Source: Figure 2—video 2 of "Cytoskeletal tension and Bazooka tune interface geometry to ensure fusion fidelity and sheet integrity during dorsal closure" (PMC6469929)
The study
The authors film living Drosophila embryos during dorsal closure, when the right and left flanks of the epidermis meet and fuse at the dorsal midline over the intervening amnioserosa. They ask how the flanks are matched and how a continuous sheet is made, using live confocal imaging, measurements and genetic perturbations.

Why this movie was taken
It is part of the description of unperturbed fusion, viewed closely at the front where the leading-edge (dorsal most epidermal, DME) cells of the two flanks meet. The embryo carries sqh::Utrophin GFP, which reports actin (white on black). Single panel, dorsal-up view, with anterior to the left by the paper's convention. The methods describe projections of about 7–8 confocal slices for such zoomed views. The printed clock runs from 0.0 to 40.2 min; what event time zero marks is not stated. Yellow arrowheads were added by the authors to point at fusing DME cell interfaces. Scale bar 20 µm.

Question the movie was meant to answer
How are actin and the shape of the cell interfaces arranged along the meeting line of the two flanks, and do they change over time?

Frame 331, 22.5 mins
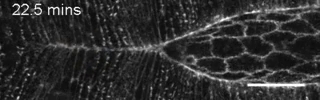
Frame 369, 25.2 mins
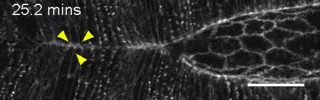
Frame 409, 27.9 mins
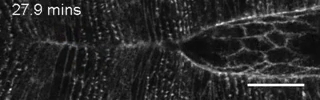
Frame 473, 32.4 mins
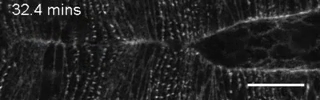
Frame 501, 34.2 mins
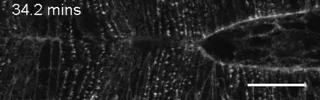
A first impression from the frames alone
The already fused sheet appears to lengthen along the anterior-posterior axis, so the seam grows from within as well as by zippering. Seen: the old zigzag and the broad clear cells under it move steadily anteriorly. The anterior end of the thick young seam and a second group of broad clear cells beneath it stay almost fixed in the field. By eye, the stretch between the posterior end of the zigzag and the start of the thick seam grows from about 12 µm at 22.5 min to about 22-24 µm at 40.2 min. The columns of actin puncta within it also look more widely spread. My notes called the drift a joint anterior shift of both flanks, which does not explain why one sealed region moves and the next does not. Inference: fused cells that had been stretched dorsoventrally relax and widen along the midline, mostly in the puncta-bearing domain, and push the older seam anteriorly. Seam length would then overestimate zippering. Alternative: actin clears from the anterior edge of the thick seam, so that edge stays still while the cells move; the nearly fixed cells beneath it argue against this only weakly.

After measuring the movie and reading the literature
Freshly sealed fly skin stretches along its seam
In all four movies measured (two more were opened but not measured), the sealed skin on the back of the fly embryo became longer from head to tail, by about a fifth to two fifths in 11 minutes in the main movie; what drives this, and whether sealing itself triggers it, was not tested.

During dorsal closure the two epidermal flanks zip together from the canthus. The first reader proposed that tissue already sealed keeps lengthening along the head-tail axis. Tracking supports that, but with smaller numbers and without showing why.

Two needed tests are missing. The unfused flank was tracked farther from the midline than the sealed tissue, so being unfused and being distant cannot be separated. Cells were not segmented, so widening of single cells is inferred.

I reduced the movie to 135 distinct images, followed the seam, and tracked lateral borders and puncta columns at fixed distances from it. Between 22.5 and 33.9 min, before the display jump, 23 of 25 overlapping intervals lengthened: 19.3 to 26.6 µm on the lower flank (+38%) and 21.4 to 25.6 µm on the upper (+20%). Unfused lower flank changed by +4% and -5% over 60 px stretches. Drift or panning would not change spacing.

Several measurements go against the original wording. The near-doubling by eye is about 1.5-fold (lower) and 1.3-fold (upper). The thick-seam region is nearly still only on the lower flank. Lengthening began before 22.5 min. It is not steady: the lower puncta domain gains almost everything after 28 min, while focus drifts, although the gain persists once the view returns. After 34.5 min 7 of 25 intervals shorten slightly. Concentration in the puncta domain is clear in one strip of four.

The extension repeats in 3 of 3 other movies measured, of 5 opened. Sealed stretches grow about 1.5-fold with ECad and about twofold with Baz over longer times, and 21 of 23 engrailed-stripe intervals grow within continuous scenes. Actin clearance alone is therefore not the explanation. Dependence on fusion is mixed: a posterior ECad stretch stays flat even as it is partly zipped, and one Baz flank grew early, when much of it was ahead of the canthus.

The cause is untested. Relaxation after fusion fits the authors' description of seam interfaces that slacken and interlock. Head involution, which would draw anterior epidermis forward, is at least as likely, since three of the four measured movies view the anterior canthus. Pushing cannot be distinguished from pulling.

The paper discusses interface length changes and width adjustment for alignment; in the text and four figure files I read there is no measure of net sealed-sheet lengthening. Figures 4 and 6 were not opened. Czerniak et al. 2016, seen only as a reference, may already cover it. I rate this a real, repeated, modestly interesting case of known epidermal spreading.

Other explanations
1. Head-involution spreading pulls anterior dorsal epidermis forward: about 45% as main cause. For: sealed tissue moves anteriorly in the main, Baz and ECad movies, all at the anterior canthus, and the most anterior borders move most. Against, weakly: in the en-RFP panel B the last stripe moves posteriorly while the first moves anteriorly; absolute motion there could include a stage shift.
2. Actin clears at the edge of either seam, without strain: about 4% as sole cause. Borders themselves separate; repeats with ECad and Baz. It may inflate the by-eye figure (inference).
3. Rotation, flattening or focus change in a thin projection: about 8%. For: the seam drifts up the field, and most of the puncta-domain gain falls at 28-33.9 min during focus drift. Against: length is kept after the view returns, both flanks stretch, three other movies agree.
4. Display jump at 34.2/34.5 min: rejected, the gain precedes it.
5. Cells added by intercalation or division: not tested; kymograph lines fan apart without obvious new lines.

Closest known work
Nearest paper opened: PMC6469929 (source). Same: interface lengths and fusing-front width change during and after fusion. Different: treated as matching of the two flanks; net AP lengthening on both flanks not measured in the parts read. PMC9148979 (opened, search terms only): lateral epidermis actively resists the amnioserosa and elongation is not simple relaxation; nothing found on AP widening after sealing. PMC5851697 (opened, search terms only): seaming speeds in Megaselia; no internal seam lengthening found. Not opened: PMC5339884 (Shot, zippering; opening of abstract only). Lead not opened: Czerniak et al. 2016, Current Biology, 'Patterned Contractile Forces Promote Epidermal Spreading and Regulate Segment Positioning during Drosophila Head Involution', seen only as a reference; by its title it may already cover this. Left as new, if it does not: a number for sealed-sheet AP extension during ongoing zippering.

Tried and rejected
Fixed-row kymographs were replaced by seam-referenced ones, since tilted borders moving with the seam could mimic AP drift. The outer upper strip anterior to x103 was not relied on: tracks jump to a dark defect at 25-27 min and merge. Earliest minutes near the canthus were not used for ratios. Comparisons across scene changes in the en-RFP movie are withdrawn. Concentration in the puncta domain: clear in 1 of 4 strips, rejected as a general claim. Unfused control at matched distance from the midline: not run. Literature searches found no report of sealed-seam lengthening.

